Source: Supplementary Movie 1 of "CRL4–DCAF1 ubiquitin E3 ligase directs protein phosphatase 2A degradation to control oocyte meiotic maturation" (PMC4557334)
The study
The authors delete DDB1 or DCAF1, two parts of this ligase, in mouse oocytes and test what the ligase does in meiotic maturation.

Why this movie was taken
It is the wild-type control; a companion movie shows DDB1-deleted oocytes. Oocytes at the germinal vesicle stage, held in milrinone, were injected with mRNAs for mCherry-securin (red; its brightness reports securin level) and GFP-tubulin (given as green; microtubules), then released from milrinone after 2 h. Left panel: transmitted-light-like image with a coloured overlay; right panel: red only, apparently mCherry-securin. The bluish colour on the left is not explained. Methods state one image every 5 min for 16 h. The printed clocks do not look like elapsed time, and the file contains many repeated frames. The printed bar says 5 µm, which looks too small for a mouse oocyte, so treat the scale as doubtful.

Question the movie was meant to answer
Does the mCherry-securin signal change during culture of a wild-type oocyte, and if so, when and how?

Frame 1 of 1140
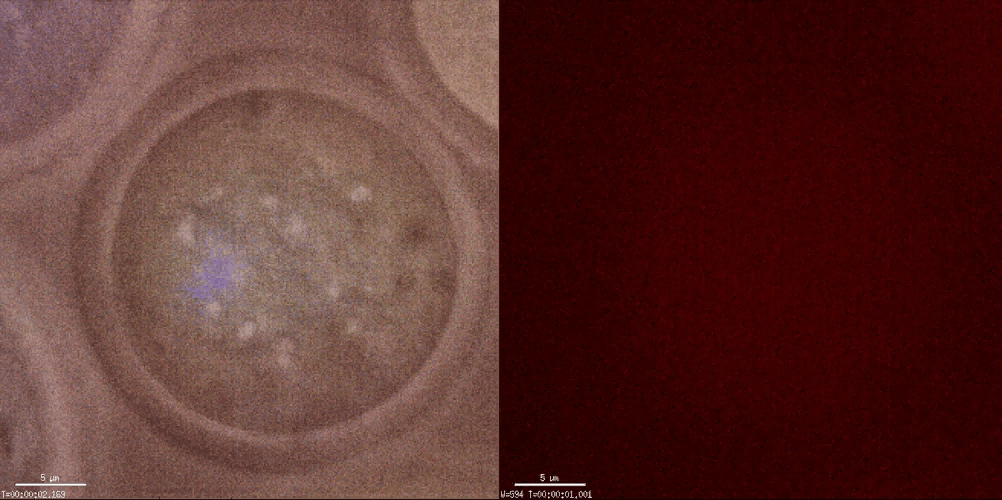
A fully grown mouse oocyte rests inside its zona pellucida, the glycoprotein coat seen as a ring around the cell, with neighbouring oocytes close by. Such oocytes wait in prophase I because high cAMP, sustained here by milrinone, keeps CDK1 low. Once the drug is removed, CDK1–cyclin B rises, the germinal vesicle breaks down and microtubules build a spindle around the bivalents. Securin holds separase inactive, protecting the cohesin on chromosome arms. APC/C ubiquitinates securin and cyclin B; in other mouse oocytes this begins in prometaphase, about two hours before separase becomes active (PMC8280194). Separase then cuts cohesin, homologues part and a polar body is extruded. Injected mCherry-securin reports the balance between translation of its mRNA and destruction, so this wild-type cell gives the baseline for asking whether losing CRL4–DCAF1 disturbs that sequence.

For now the oocyte is undivided, with no polar body in view. mCherry-securin looks very faint and diffuse, yet the oocyte is already about a quarter brighter than the medium around it, so a pool of reporter has probably been translated during the hold; autofluorescence may contribute. I cannot make out a germinal vesicle or nucleolus, so the nucleus may be out of focus or already broken down. A compact, off-centre patch of unexplained overlay signal could mark chromatin or gathering microtubules; its later behaviour should help tell which.

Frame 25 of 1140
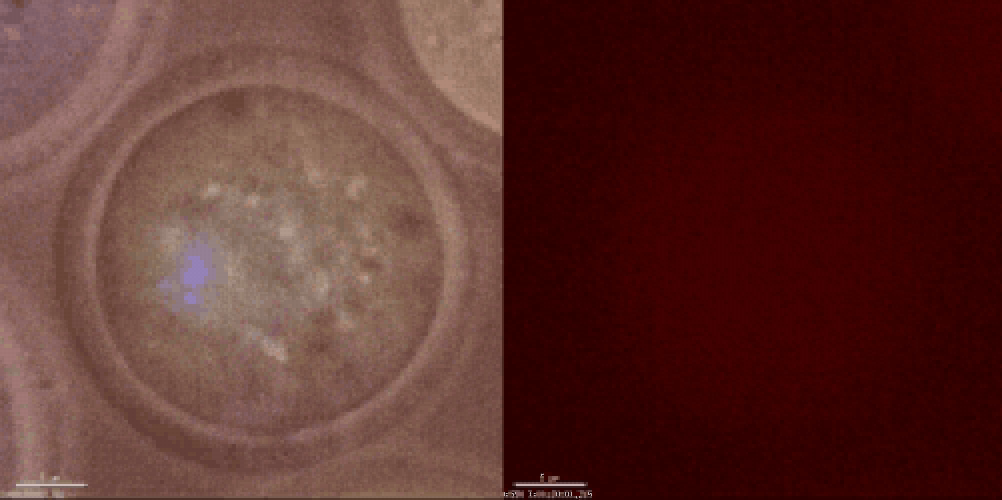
The oocyte is still before anaphase I: it remains one round cell with no polar body. mCherry-securin is faint and diffuse but already distinct from the medium, and its excess over that background is about 6% higher than at the start. That would fit continued translation of the injected mRNA, though so small a step could also be noise or focus, and nothing suggests securin destruction. The frame clocks appear to advance in roughly 5-min steps, which fits the stated imaging interval and puts this at about 20 min.

Inside, the cytoplasm is active. Pale granules or vesicles around the centre change position between time points, probably moved by actin and microtubule-based transport. The off-centre overlay patch persists in the same region, so it is a real structure. It looks diffuse for most of the interval, then more compact and lumpy at the end. That could be condensing chromatin or gathering microtubules, but one time point could equally reflect focus or compression. Whether the germinal vesicle has broken down remains unresolved.

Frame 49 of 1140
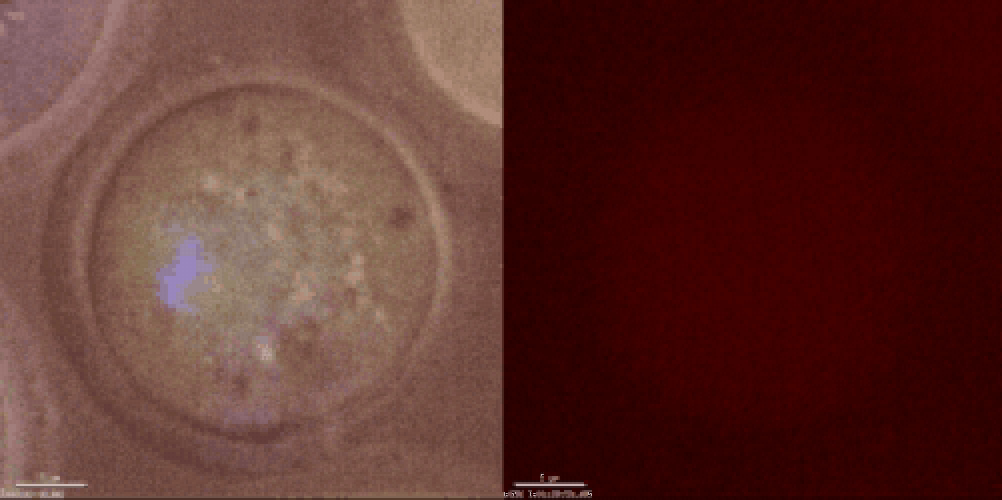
The oocyte is still before anaphase I: it stays a single round cell with no polar body. mCherry-securin remains a faint haze, but its excess over the surrounding medium has crept up by about another 7%, in the direction expected if the reporter is still being translated faster than it is destroyed. A neighbouring oocyte brightens similarly and focus is shifting, so the rise is tentative; nothing suggests APC/C-driven loss.

The clearer change is in the off-centre labelled structure, which goes from a loose cluster to a more continuous, oblique band. It keeps about the same distance from the nearest cortex, so it is reorganising in place rather than migrating. That would fit microtubules gathering around condensed chromosomes, or the chromosomes themselves drawing together, though a tilt or focus shift could also contribute. Its solid, blocky look now is probably compression, as was the compactness I noted at frame 25.

Granules keep rearranging around the cell centre, and no nuclear boundary is visible. Germinal vesicle breakdown may already have happened, but this does not prove it.

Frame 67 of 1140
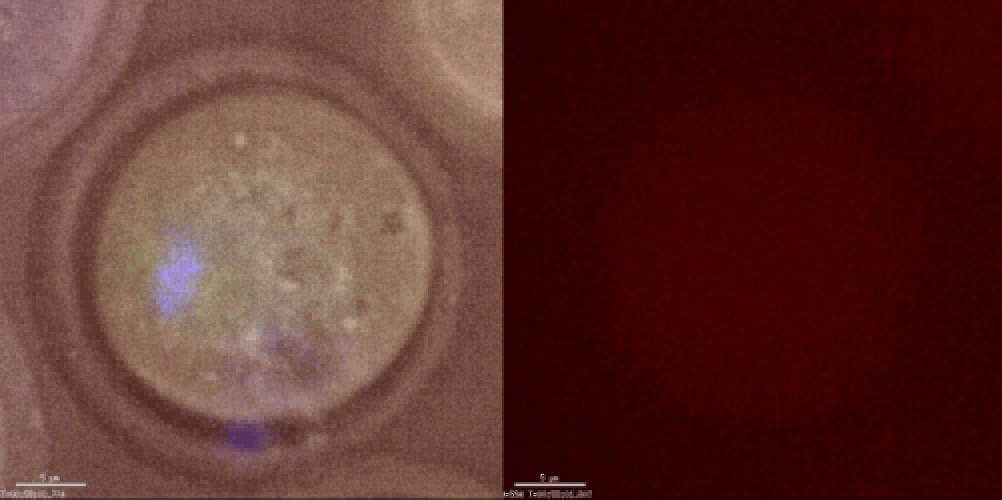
The oocyte has probably already broken down its germinal vesicle and is organising its first meiotic spindle. Weak haze, which fits GFP-tubulin, has become discernible on both sides of the off-centre patch, clearer on the side facing the cell centre and fainter toward the nearest cortex. A compact body between two microtubule-rich zones is what chromosomes gathered near a spindle equator would look like, so I now favour chromatin over microtubules for the unexplained label. The signal is too weak to show poles or confirm bipolarity. In other mouse oocytes a bipolar spindle takes several hours to form after milrinone removal; if this is one, the clock, now near 55 min, probably did not start at release.

The file does not refresh the mCherry-securin image within this interval; it appears to do so only about every 20 minutes, so its apparent steadiness here says nothing about synthesis or APC/C-driven loss. A second labelled spot at the oocyte margin was already faintly visible; it sharpens as focus shifts, perhaps an attached somatic cell or debris. Nothing shows it being extruded as a polar body.

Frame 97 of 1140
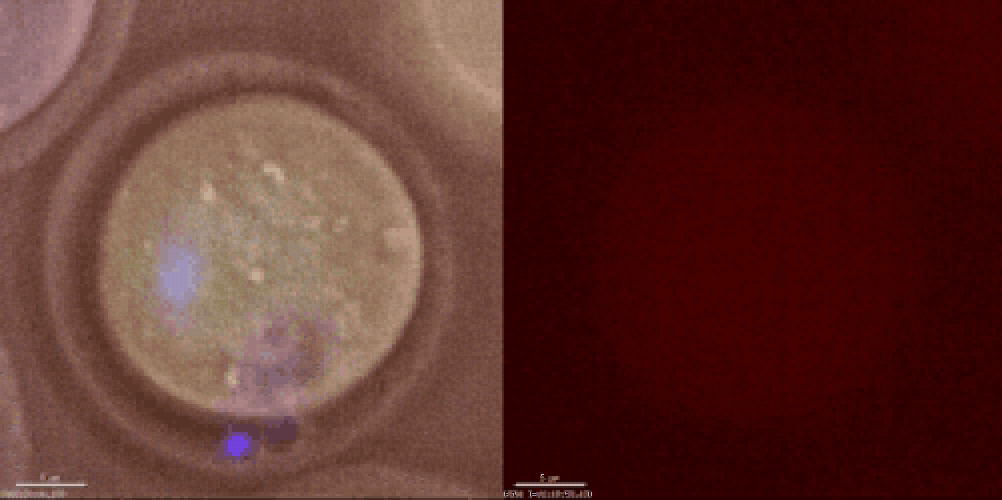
The oocyte is still in meiosis I, with its chromosomes held in place and no anaphase. The labelled patch I read as chromatin stays as one mass at about the same distance from the nearest cortex, neither splitting nor moving outward, while the clock advances about 25 min to near 1 h 20 min. GFP-tubulin haze persists beside it, mainly toward the cell centre, which still fits an assembling spindle, though no poles can be resolved. Late on, both signals blur and dim while the marginal spot sharpens and a dark vacuole turns bright, so focus drift explains this better than chromosome decondensation or microtubule loss.

The marginal spot now clearly lies outside the oocyte, in or near the zona, and a diffuse labelled area overlaps the adjacent cytoplasm. That area is probably out-of-focus material such as a somatic cell remnant; no furrow or extrusion produced either.

mCherry-securin keeps edging upward and is now about a fifth further above the surrounding medium than at the start. That fits slow net accumulation with translation ahead of destruction, although the focus shift could supply part of it.

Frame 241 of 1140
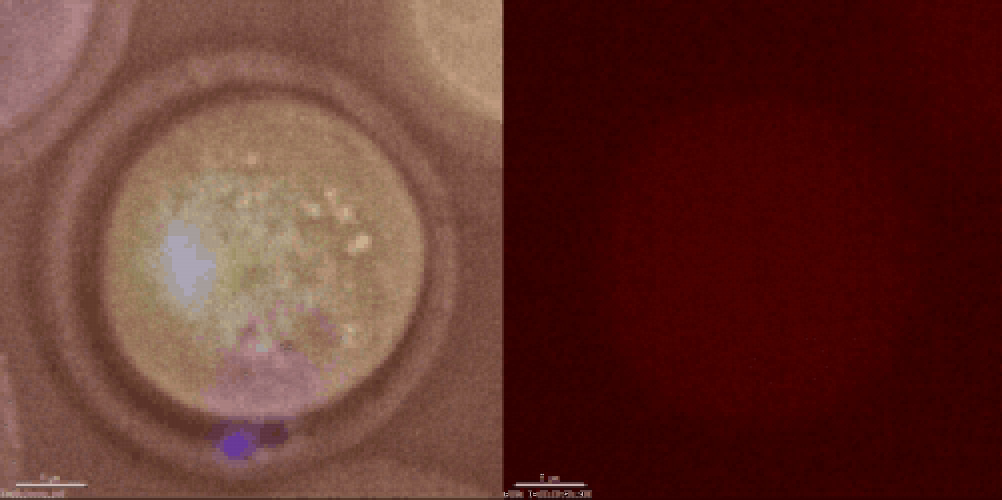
The oocyte appears to be strengthening its meiosis I spindle while holding its chromosomes together. Over about two hours by the clock, to near 3 h 20 min, GFP-tubulin haze becomes broader and clearer beside the chromatin-like mass, strongest toward the cell centre and weaker toward the near cortex. The mass stays one elongated body, lying roughly parallel to that cortex, and does not split or move outward, so this is probably continued spindle assembly and chromosome alignment, with homologues still linked. Poles and individual bivalents remain unresolved, so neither bipolarity nor attachment can be confirmed.

The central cytoplasm grows more mottled and pale vesicles now lie mostly on the side away from the spindle, probably reflecting organelle redistribution around it. The diffuse patch beside the external spot flattens into a cap, but no furrow or bulge forms, so it still looks extraneous.

mCherry-securin reaches a plateau: its excess over the medium is about a third above the starting value near 2 h 40 min and then holds slightly below that. Synthesis and destruction of the reporter are therefore probably close to balance, with no fall that would indicate strong APC/C activity. A neighbouring oocyte brightens too, so optics may share in the rise.

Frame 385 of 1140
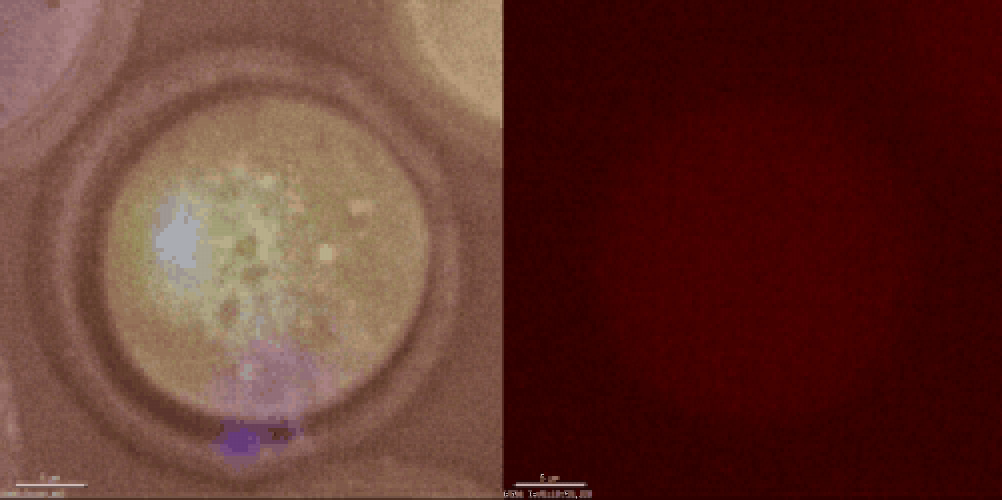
The oocyte remains in meiosis I, with its spindle apparently still maturing. Over about two more hours by the clock, to roughly 5 h 20 min, GFP-tubulin haze strengthens around the chromatin-like mass. It extends both toward the cell centre and into the cytoplasm near the closest cortex, as expected if more microtubules are assembling around the chromosomes. The mass stays single and parallel to that cortex, consistent with linked homologues near the equator of a spindle pointing outward, though poles remain unresolved.

From about 3 h 50 min to 5 h the mass slides gradually along the cortex by roughly 8% of the cell's diameter, then stops. It stays about a quarter of a diameter from the cortex throughout, so this is not the outward migration that actin drives in other mouse oocytes. Slow turning of the spindle or whole oocyte would explain it better.

mCherry-securin holds its plateau, varying by a few percent without a trend, so reporter synthesis and destruction look balanced. No furrow forms, and nothing yet indicates APC/C-driven anaphase.

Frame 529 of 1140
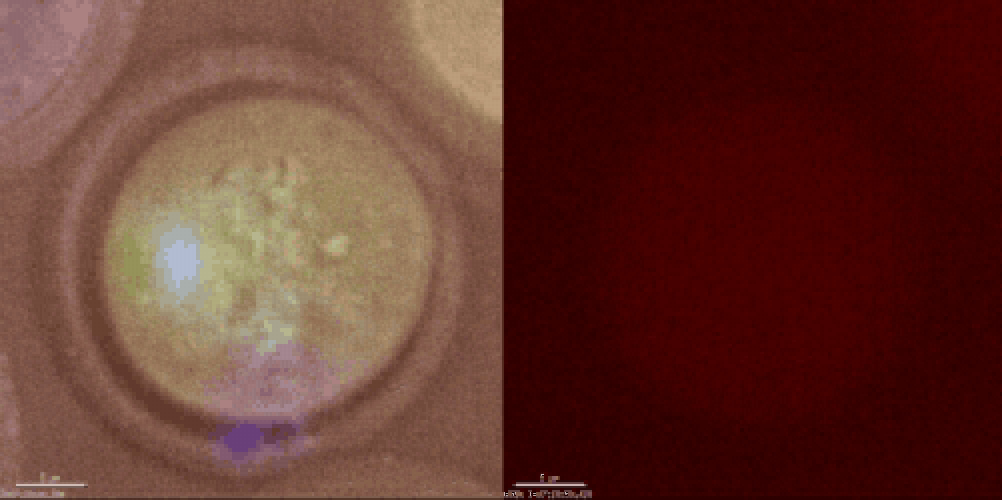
The oocyte appears to be completing chromosome alignment on its meiosis I spindle, still before anaphase. Over about two hours by the clock, to roughly 7 h 20 min, the chromatin-like mass first changes tilt, then late in the interval becomes brighter and more compact, lying parallel to the nearest cortex. GFP-tubulin gathers on its cortical side into a distinct patch by the end, opposite the broader signal toward the cell centre. This supports a spindle pointing outward, the patch probably marking its outer half. Better focus could add to the sharpening, and poles remain unresolved.

The mass slides back along the cortex by about 6% of the cell's diameter, undoing most of its earlier slide, and comes only marginally closer to the cortex. Such back-and-forth movement fits passive turning of the spindle or oocyte better than directed migration.

mCherry-securin stays faint and essentially flat. With one undivided chromatin mass and no furrow, separase is probably still restrained.

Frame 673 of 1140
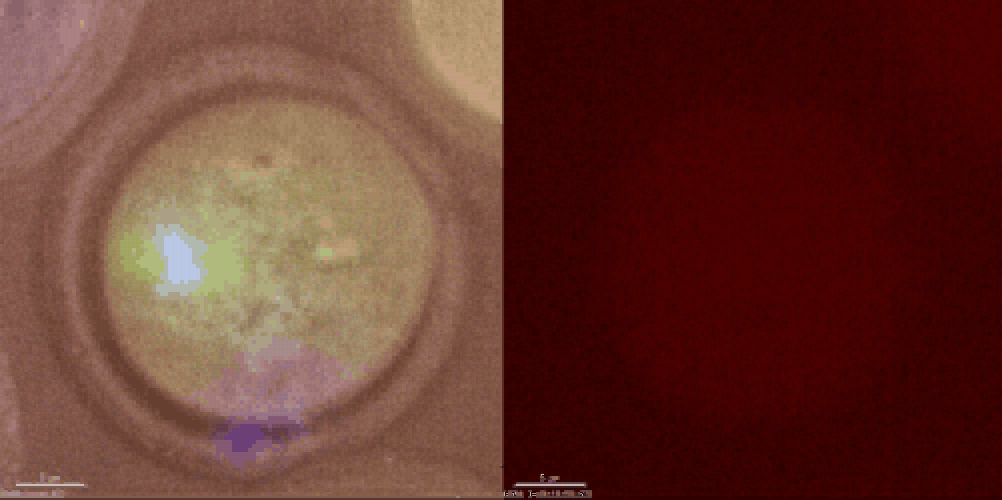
The oocyte now has what looks like a bipolar meiosis I spindle, with its chromosomes held at the equator before anaphase. Over about two hours by the clock, to roughly 9 h 20 min, the diffuse inner GFP-tubulin haze condenses into a distinct lobe beside the chromatin-like mass, matching the one on the cortical side. This is clear within the first 40 minutes and then persists, so microtubules have probably been organised into two half-spindles. It also strengthens my chromatin reading of the unexplained label, although the poles themselves remain unresolved.

The outer lobe reaches almost to the cortex while the chromatin barely moves toward it, so the spindle may already be close enough for polar body extrusion without long migration. The mass becomes irregular and slightly oblique, which could reflect chromosome oscillation or tilt; it does not split.

mCherry-securin slips by about 8% against the surrounding medium while a neighbouring oocyte stays steady. This could be the first slow APC/C-driven loss, as other mouse oocytes begin destroying securin well before separase is active (PMC8280194), but the change is close to noise. No furrow forms, consistent with separase still being restrained.

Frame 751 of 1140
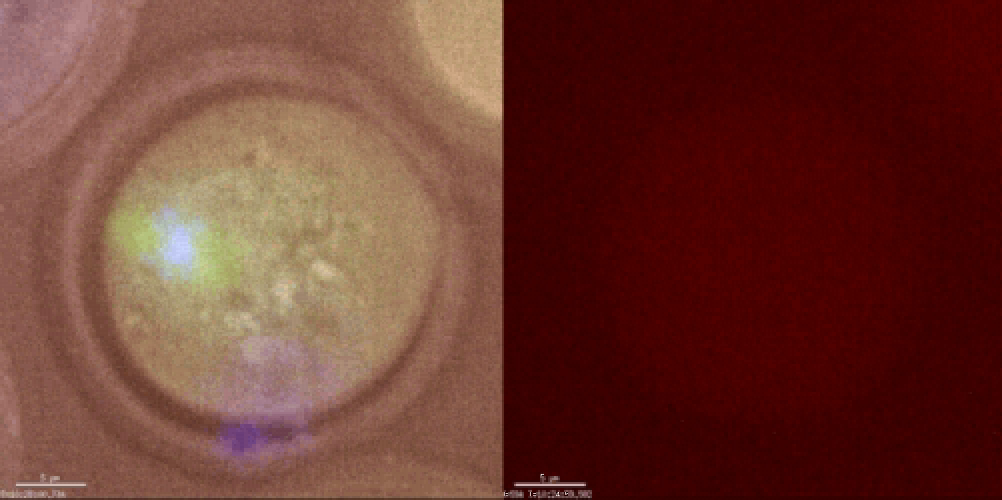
The oocyte keeps its chromosomes between two half-spindles, and APC/C may be starting to destroy securin. Over about 65 minutes by the clock, to roughly 10 h 25 min, mCherry-securin's excess over the medium edges down by about 5%, most of it by the last refreshed image at 10 h 20 min. A rising background haze also helps the oocyte fade into its surroundings, but a neighbouring oocyte keeps its own contrast. That would fit early securin ubiquitination ahead of anaphase, though the step is small and continued loss would be more convincing.

The spindle turns gradually, by nearly 20°: its outer GFP-tubulin lobe slides along the cortex while the inner lobe swings the opposite way, leaving the axis oblique. Opposite movement of the two lobes about the chromatin supports rotation of one bipolar structure, probably through forces from cortical and cytoplasmic actin. The outer lobe stays at the cortex, where a polar body could form. The chromatin has an uneven outline but remains one mass, with no furrow, so separase has not yet visibly parted the homologues.

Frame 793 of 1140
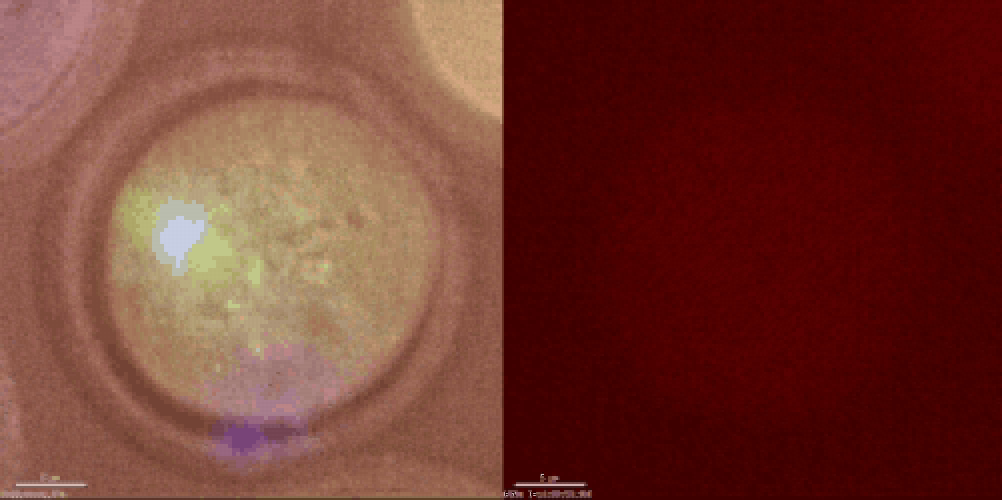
The oocyte is still holding in metaphase I, its chromosomes kept between two half-spindles while securin continues to fall. Over about 35 minutes by the clock, to roughly 11 h, the chromatin-like mass stays single. GFP-tubulin persists on both sides of it, with the outer lobe against the cortex. The spindle keeps rotating, by roughly another 10°, and the chromatin slides along the cortex by a few percent of the cell's diameter, so the outer pole has not yet settled. Coarse compression in the latest time point explains the chromatin's sudden solid outline and the small bright spots in the cytoplasm.

mCherry-securin's excess over the medium drops by about another 9%, although the whole field looks brighter because diffuse background haze is climbing. A neighbouring oocyte keeps its contrast, so this strengthens the case that APC/C is already destroying securin, still slowly. With no chromosome separation or furrow, enough securin or CDK1 activity presumably remains to restrain separase.

Around the spindle, pale vesicles shift from a few large clusters to smaller scattered ones, probably through continuing cytoskeletal transport, with focus possibly contributing.

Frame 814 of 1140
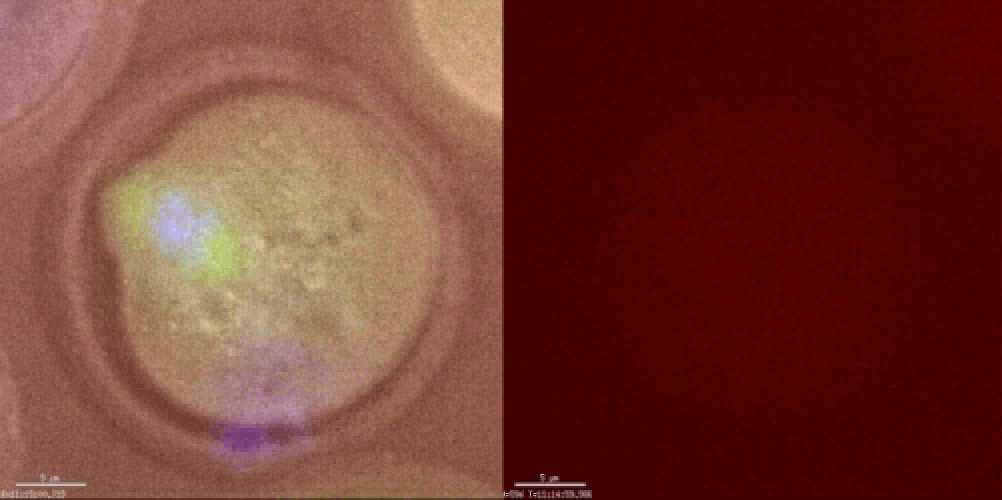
The oocyte appears to enter anaphase I and begin polar body extrusion. For about the first 10 minutes the chromatin stays a compact mass between the half-spindles. Then, within one imaging interval of about 5 minutes, it dims and spreads along the spindle axis, with a smaller lobe toward the cell centre. The GFP-tubulin lobes also move about a fifth farther apart, so the spindle is probably elongating. This suggests separase is cutting arm cohesin and homologues are starting to part, though two clear sets are not yet resolved.

In the same step the cortex over the outer spindle pole bulges out and its flanks draw inward, and the shape persists to the end, near 11 h 15 min. In other mouse oocytes, CDK1 inactivation at anaphase onset triggers actin assembly that pushes the spindle into the cortex and makes it protrude (PMC6168559); that probably drives this, and no closed furrow is visible.

The file does not refresh the mCherry-securin image in this interval, so its unchanged look is uninformative. Anaphase implies that enough securin and cyclin B had already been destroyed, which fits the slow decline before it.

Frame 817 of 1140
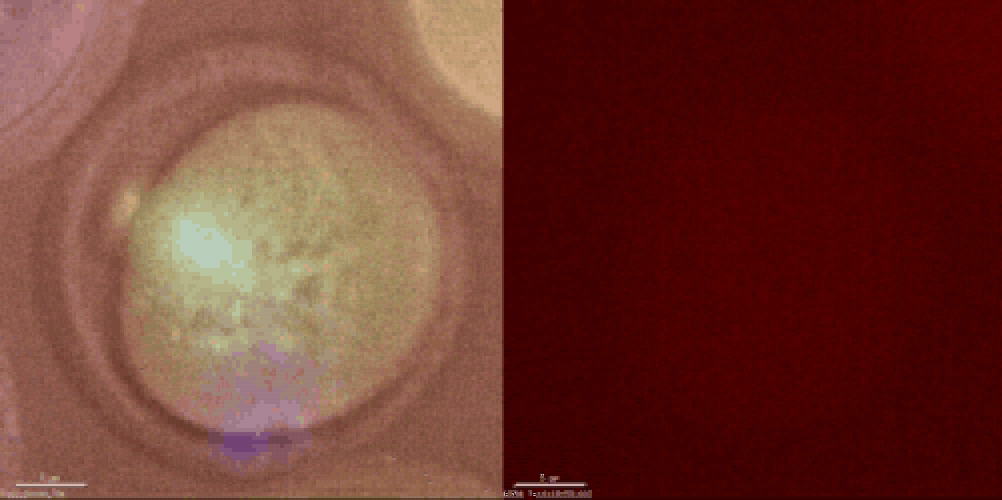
The oocyte is in anaphase I, with its cortex actively remodelling over the spindle. Within one imaging step of about 5 minutes, to roughly 11 h 20 min, the pointed bulge gives way to a small rounded body just outside a retracted cortex. Actomyosin constriction at the bulge's flanks would do this. The body could be the first polar body partly out of focus, but it is small and shows no clear chromatin label, so a cytoplasmic bleb is also possible; I cannot say that abscission or chromosome extrusion has happened.

The separate GFP-tubulin lobes and chromatin mass merge into one bright band along the spindle axis. Microtubules gathering in the central spindle between parting homologues would fit, though blur and coarse compression hide any two chromosome sets.

mCherry-securin falls sharply. Its excess over the medium is nearly 30% lower than in the last refreshed image, at about 11 h, while a neighbouring oocyte keeps its contrast. A drop confined to the dividing cell is what fast APC/C-driven destruction would produce, and it brackets the onset of chromosome spreading; the 20-minute sampling hides which came first.

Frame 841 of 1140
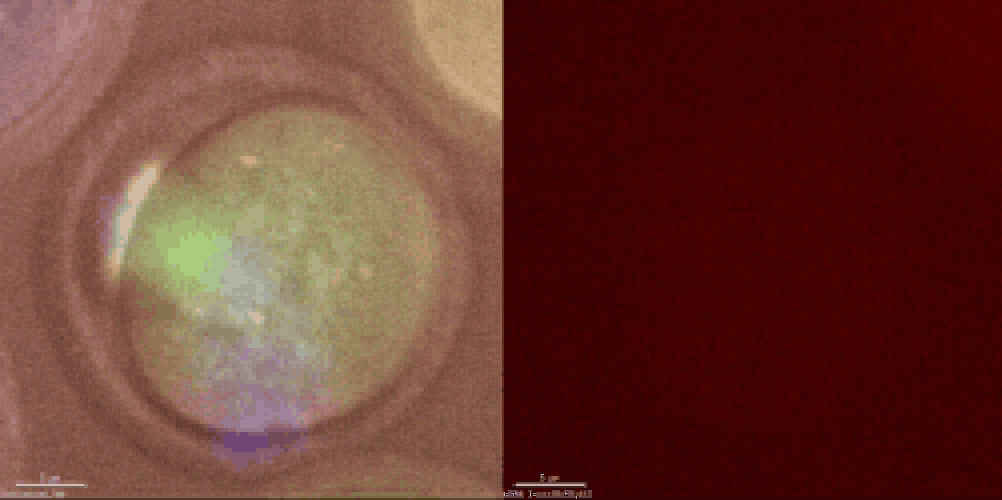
The oocyte now parts its homologous chromosomes and forms what is probably its first polar body, over about 20 minutes by the clock, to near 11 h 40 min. In the first new time point, the chromatin label splits along the spindle axis into a patch at the cortex and another toward the cell centre, with GFP-tubulin between them. GFP-tubulin then strengthens there while the inner set remains in the oocyte, as expected for central-spindle microtubules that help position the cytokinetic furrow.

The small external body gives way to a crescent over the outer pole, which thins and brightens; a little chromatin-like label appears on its outer side at the end. This probably marks a flattened polar body holding the outer set, although abscission is not visible.

mCherry-securin keeps falling steeply, losing about 40% of what remained 20 minutes earlier, while a neighbouring oocyte does not fade. APC/C is therefore probably still destroying securin as the homologues separate, which keeps separase free to finish cutting arm cohesin.

